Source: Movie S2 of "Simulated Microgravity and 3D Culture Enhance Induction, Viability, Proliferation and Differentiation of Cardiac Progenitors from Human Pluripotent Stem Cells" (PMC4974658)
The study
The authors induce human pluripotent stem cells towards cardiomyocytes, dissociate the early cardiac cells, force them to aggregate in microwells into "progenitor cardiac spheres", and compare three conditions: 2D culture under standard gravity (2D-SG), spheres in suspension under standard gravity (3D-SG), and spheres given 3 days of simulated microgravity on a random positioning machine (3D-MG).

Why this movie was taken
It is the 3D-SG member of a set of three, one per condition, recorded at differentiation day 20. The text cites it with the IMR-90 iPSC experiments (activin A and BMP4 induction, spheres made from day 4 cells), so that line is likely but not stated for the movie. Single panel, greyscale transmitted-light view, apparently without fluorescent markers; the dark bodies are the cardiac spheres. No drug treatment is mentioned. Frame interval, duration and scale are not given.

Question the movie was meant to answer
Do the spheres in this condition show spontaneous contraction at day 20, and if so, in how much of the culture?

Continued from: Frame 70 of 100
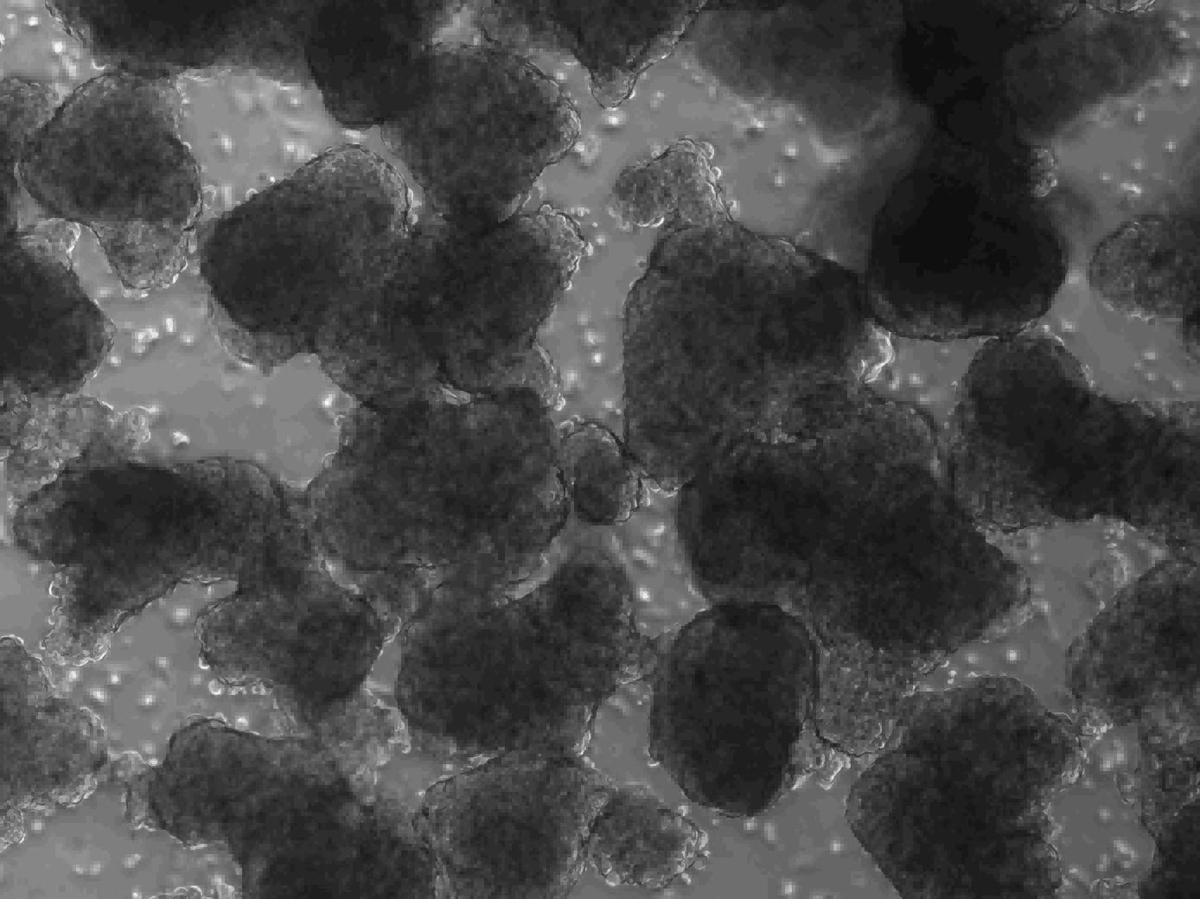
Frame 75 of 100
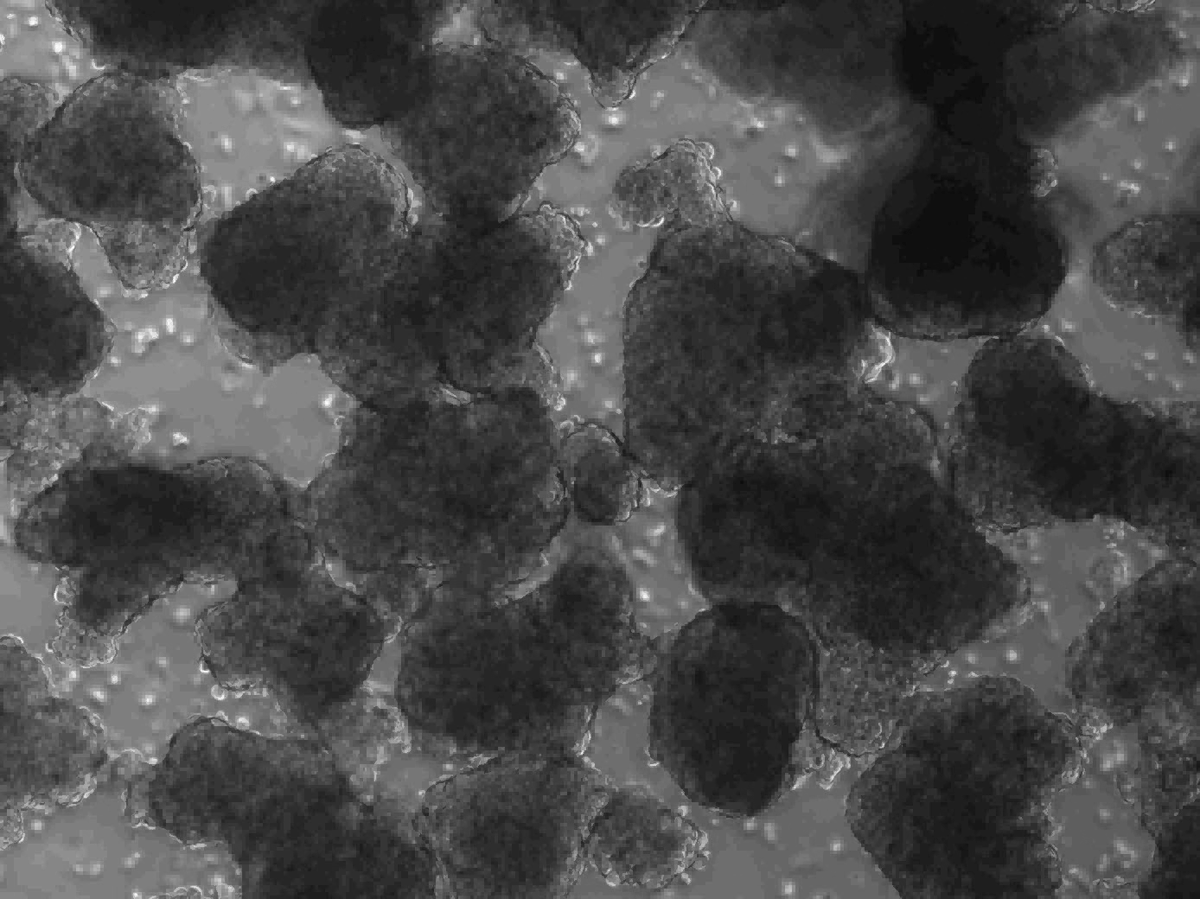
Two twitches finish and another begins. The elongated body at the lower left reaches its peak near frame 71 and draws its blunt end back by about 73, completing a second cycle about 64 frames after its first with almost the same deformation. It is therefore a slow beater rather than a one-off mover. The oval sphere at the far right also recoils, ending a third twitch spaced about 24 frames from each of the two before it, which makes it one of the steadiest pacemakers in view.

Over the last two frames the lobed aggregate at the left begins a third contraction, about 25 frames after its second, following a gap of about 27. Its ragged tail shifts inward and the joined lobe's lower margin bulges over most of the row of small cells beneath. A rounded crease also sharpens in the neck between body and lobe, so shortening myocytes are probably compressing or folding this junction. Repeated deformation at similar intervals now strongly supports a local pacemaker that is roughly, not perfectly, regular. Whether the lobe contracts or is pushed remains open.

The dark sphere above has not followed, and the central and thick upper aggregates stay near rest, so activity remains uncoordinated.

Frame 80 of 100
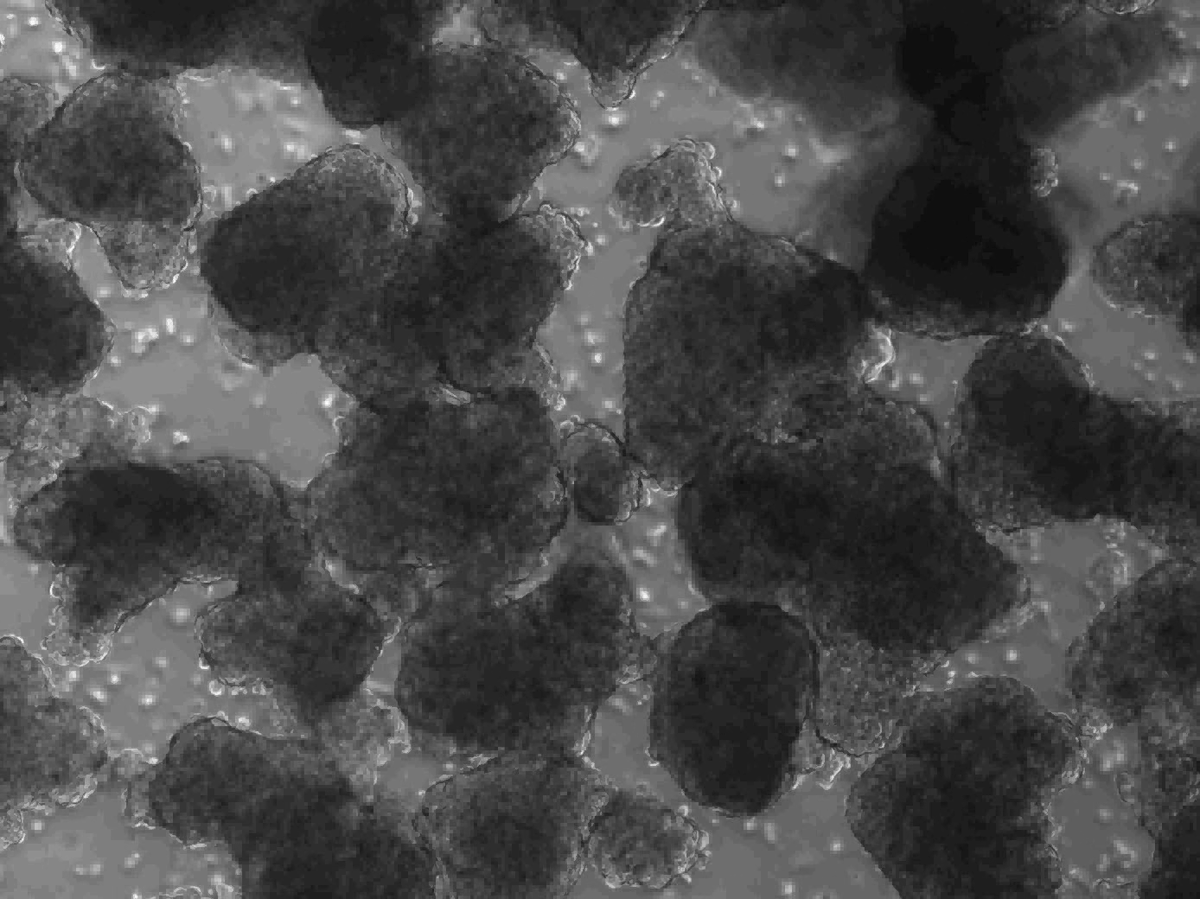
The lobed aggregate at the left relaxes, completing its third contraction cycle. Within about two frames its joined lobe draws up and uncovers most of the row of small cells beneath, the crease in the neck fades, and the ragged tail eases back outward more slowly. A crease that appears with shortening and disappears with recoil is probably reversible folding of the junction under load, rather than a lasting change in how the two parts are joined.

The main new movement is on the other side of the culture. From about frame 77 the elongated aggregate just below the thick upper one contracts for about three frames. Its near end is drawn toward its own middle, and the large central masses beside it shift toward it. That shift is opposite to the one they made in their own beats, so they are probably being pulled rather than contracting.

The dark sphere above the lobed aggregate has still not followed, about six frames after this beat began. In the last frame the thick upper aggregate starts to shift along its lower margin on the side next to the central tissue, perhaps the start of another contraction. Recoil is needed to confirm it.

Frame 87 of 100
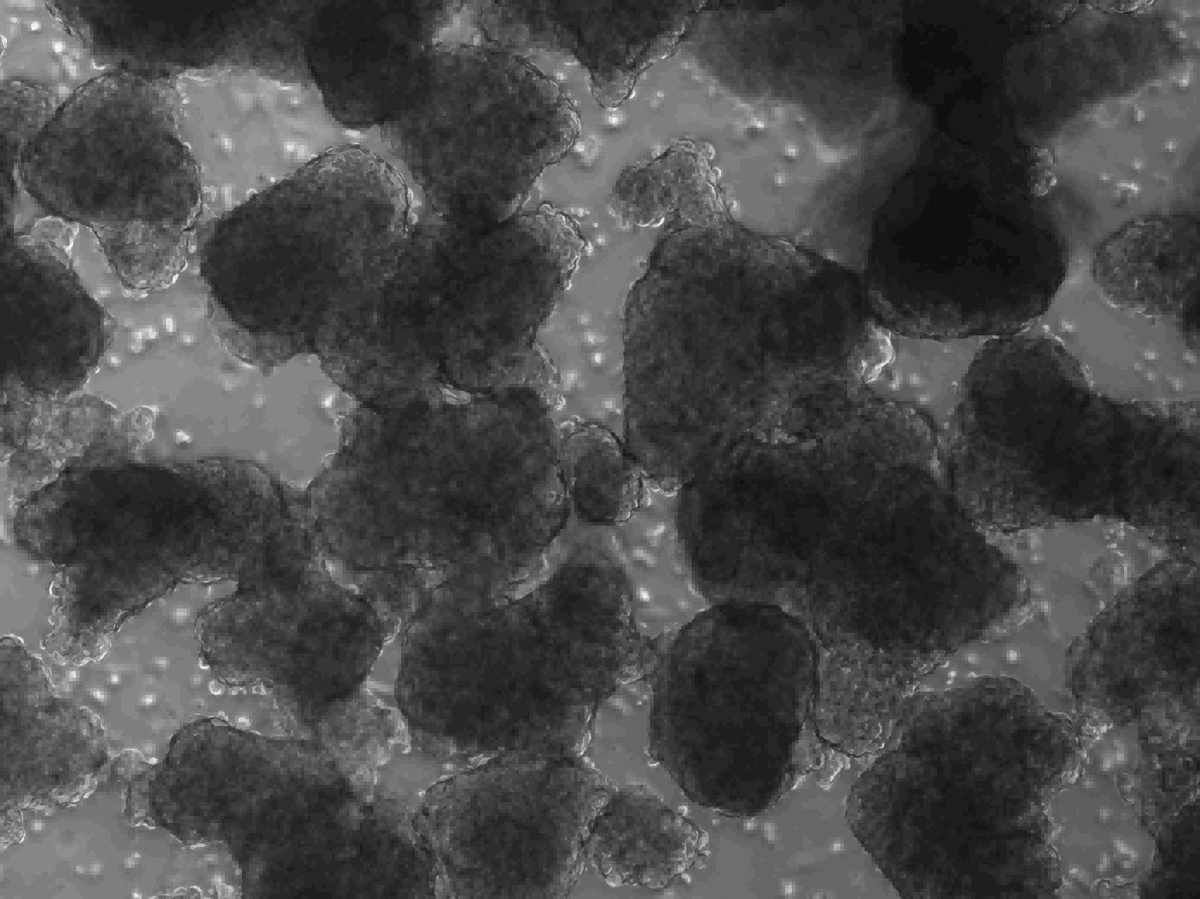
The thick upper aggregate moves twice in quick succession. In the first movement, around frames 81 and 82, its lower margin lifts most on the side next to the central tissue while its flank cell cluster is pushed the opposite way from before. In the second, at frames 84 and 85, the aggregate and the blurred masses above it repeat the familiar upward pull, about 26 frames after the last one and at nearly the same size, then recoil by about frame 87. The familiar pull has come at steady intervals of about 25 frames, so the first movement looks like an extra contraction at a different site in this joined tissue, perhaps an independent pacemaker that did not capture or reset the main one.

In the last frame the dark sphere at the left edge starts a third contraction, about 30 frames after its second, with the same combination of sliding edge, pulled cell bridge and outward-pushed pale mass. Its lag behind the lobed aggregate below has grown from about two to eight to thirteen frames, which strengthens the case for separate pacemakers with different periods over a fixed conduction delay. The rounded lower lobe of the mass left of centre begins a small twitch at the same moment. The lobed aggregate stays near rest.

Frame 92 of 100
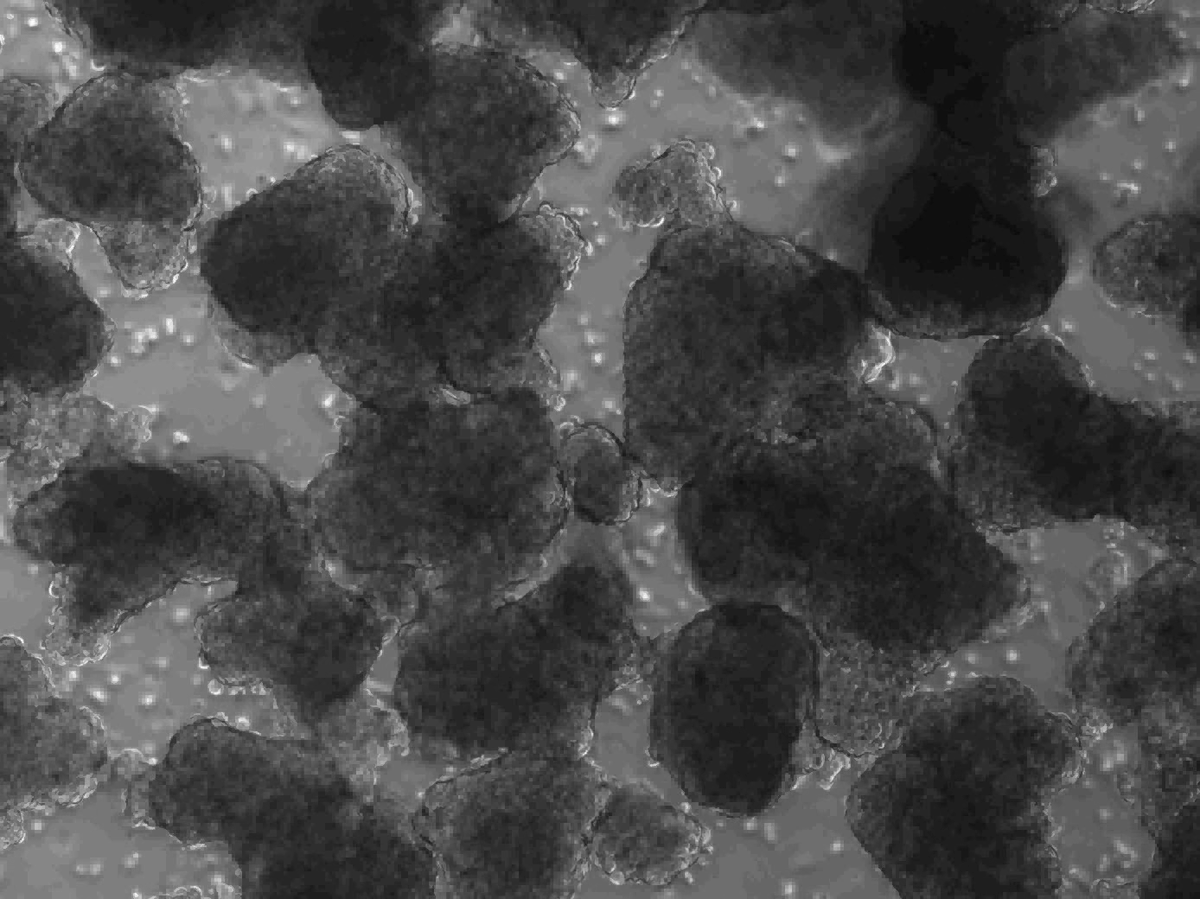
The dark sphere at the left edge relaxes by about frame 90, which confirms its third twitch. Its free edge slides back and the loose pale mass below withdraws with it, consistent with calcium being cleared from the myocytes while the softer attached tissue follows. Three pull-and-recoil cycles, spaced about 33 and 30 frames apart, make a recurring local pacemaker the best explanation here too. Meanwhile the rounded lower lobe of the mass left of centre finishes a small twitch. Its free flank has now bulged about every 23 to 25 frames, twice without any contraction in the lobes above, so it probably has a pacemaker of its own.

From about frame 91 the large body below that mass contracts together with the sphere beneath it, pushing its left flank outward and shifting the small ragged sphere alongside. This is almost exactly the movement they made about 78 frames ago, so both are beating tissue with a very long interval. They again start in the same frame, which fits electrical coupling across their contact or one pulling the other.

The thick upper aggregate, the lobed aggregate at the left and the large central masses stay near rest, so activity remains local and uncoordinated.

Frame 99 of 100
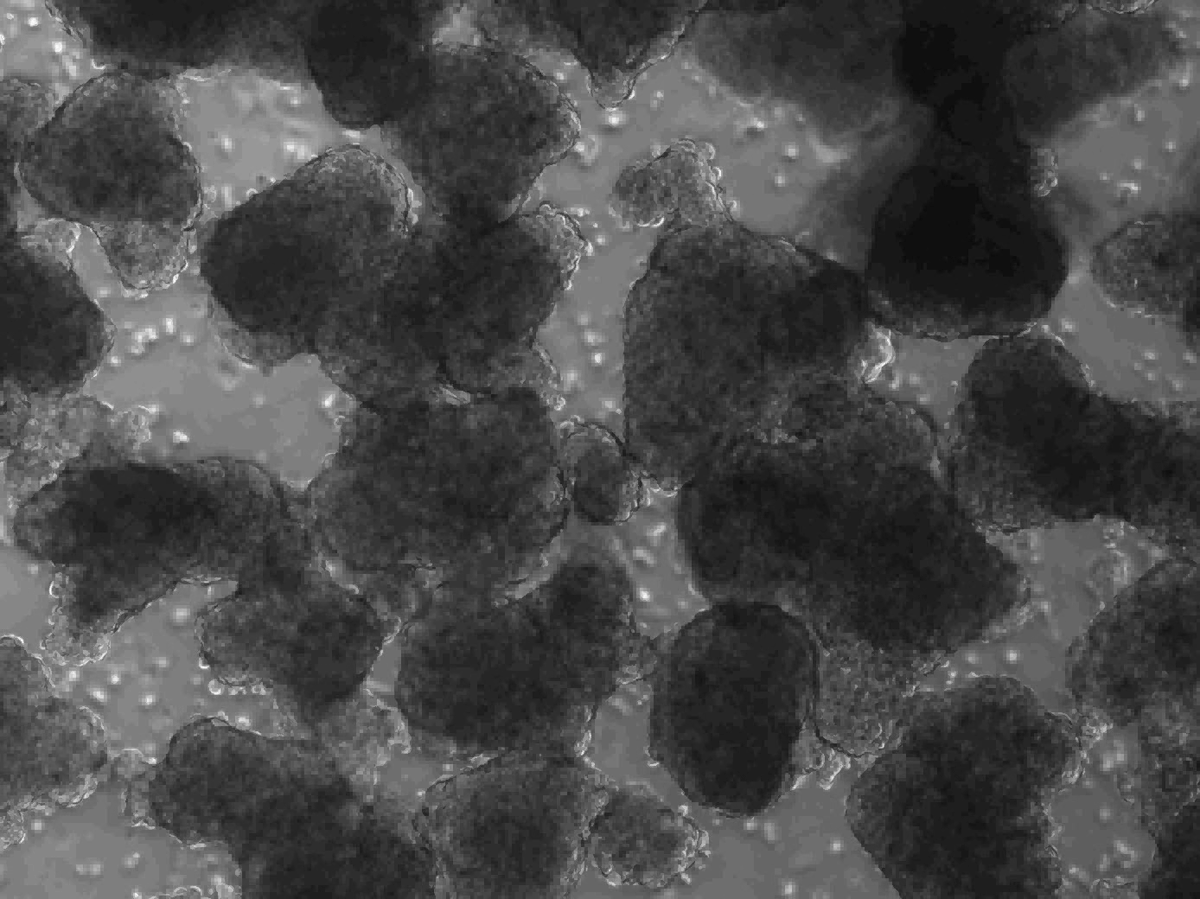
The large body below the lobed mass left of centre and the sphere beneath it relax, completing their second contraction. The body draws its left flank away from the neighbouring lobe and widens the gap by about frame 94, then holds, as expected when calcium is cleared and stretched tissue recoils.

The oval sphere at the far right then twitches for a fourth time, around frames 96 and 97, and recovers. Its intervals of about 24, 24 and 26 frames point to a fairly steady local pacemaker. The lobed aggregate at the left is about 25 frames past the start of its third beat and has not begun a fourth, which is unsurprising after gaps of about 27 and 25. The dark sphere stays at rest, and the thick upper aggregate shifts only slightly in the last frame.

Overall, the movie shows spontaneous, repeated contraction in about a dozen bodies or joined groups, spread through most of the culture and each on its own schedule. Nearly every other body moves at some point, but mainly when a neighbour beats, so some may be dragged rather than contracting. The fraction of cardiomyocytes cannot be inferred from motion alone.

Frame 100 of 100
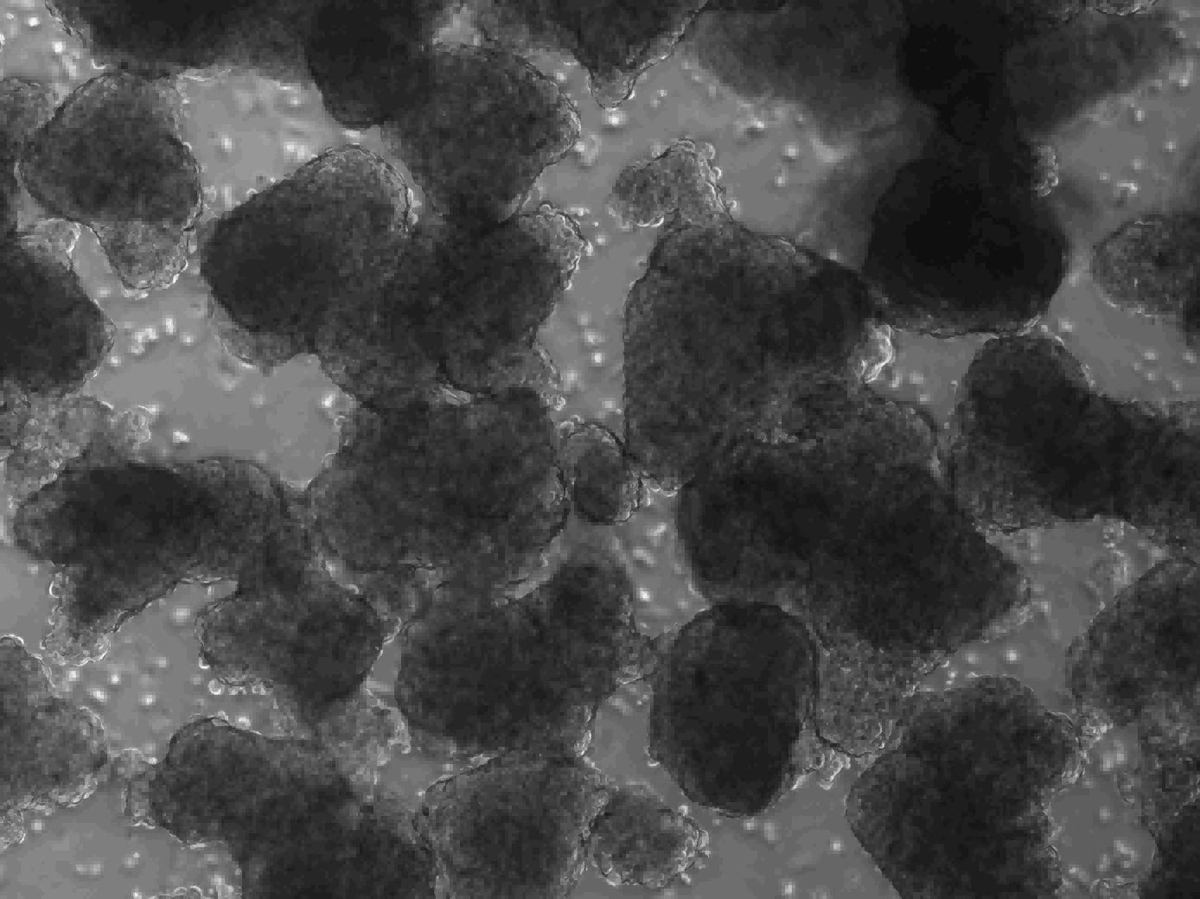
The thick upper aggregate starts another contraction just as the recording ends. In this single step its lower margin lifts, most strongly on the side next to the central tissue, while its flank cell cluster is pushed away from that tissue and the shoulder of the adjoining central mass shifts slightly toward the aggregate. Myocytes shortening in the dense tissue would reshape the body this way and pull on what is attached.

This is the pattern of the extra contraction about 19 frames ago, not of the larger pull it shares with the blurred masses above. A second pacemaking site in this joined tissue therefore becomes more likely, because the same deformation has now appeared twice. The larger pull is not yet due: it has come about every 25 frames, and the last was about 16 frames ago.

The lobed aggregate at the left has not begun a fourth beat, and its row of small cells stays uncovered. No recoil is recorded for the upper aggregate, so this last contraction remains probable. The other spheres stay at rest.

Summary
About a dozen cardiac aggregates or joined groups contract spontaneously and recoil, each largely on its own schedule. In such immature myocytes, pacemaker currents are known to trigger calcium release and sarcomere shortening; here only the resulting movement is visible. Pulls start within a frame or two, and most relax over two to four frames, as expected when calcium is cleared and strained tissue springs back.

The thick upper aggregate and the masses joined to it beat at about frames 8, 33, 58 and 84, with a second pattern at 81 and 100. The lobed aggregate at the left beats at 22, 50 and 75, the dark sphere above it at 25, 58 and 88, and the oval sphere at the far right at 22, 46, 70 and 96. The central masses beat at 37 and 60 and the lobed mass left of centre at 40 and 63, while its lower lobe moves at 16, 41, 64 and 88. Slower repeats come from the notched aggregate at the lower right (21, 65), the elongated body at the lower left (7, 71), and the large body and sphere below centre (14, 92). Intervals therefore run from about 23 to 78 frames. Without a known frame interval, these cannot become beats per minute.

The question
Yes. Spontaneous contraction is clear and spread through most of the culture. Within each body the same deformation recurs almost unchanged, with recoil between: the upper aggregate four times about 25 frames apart, the lobed aggregate and the dark sphere three times each, the oval sphere four times.

Beating is widespread but not synchronous. An exact fraction is unsafe, because nearly every remaining body moves only with a neighbour or just once, so it may be dragged, and because intervals as long as 78 frames mean that others could beat too rarely to be caught. In the companion 2D-SG movie nearly the whole field pulses together, about every eight frames. In the 3D-MG movie bodies also move separately, but with more pulses per recording. Frame intervals are not given, so the rates cannot be ranked.

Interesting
Neighbours may lack electrical coupling. The dark sphere's lag behind the lobed aggregate grows from about two to eight to thirteen frames, which suggests separate pacemakers. I am fairly confident, though variable conduction remains possible. Calcium or voltage imaging with pacing of one body, plus connexin 43 staining at the contact, would test this.

Central tissue may trigger the lobed mass left of centre. That mass follows by about four frames on both beats. The small sphere between them is pressed toward it each time, so stretch could act as well as current. In other fused cardiac microtissues, action potentials cross myocyte spheroids within about 20 ms but are delayed or blocked by fibroblast spheroids (PMC5929561). Confidence is low with two cycles. Calcium imaging, a gap junction blocker and cutting the contact would separate conduction, mechanical triggering and chance.

The thick upper aggregate may hold two pacemaking sites. It shows two different deformations, one every 25 frames or so and another at 81 and 100, and the extra contraction at 81 hardly shifts the main rhythm. Confidence is moderate for two sites and low for their location. Optical mapping of the joined tissue would test it.

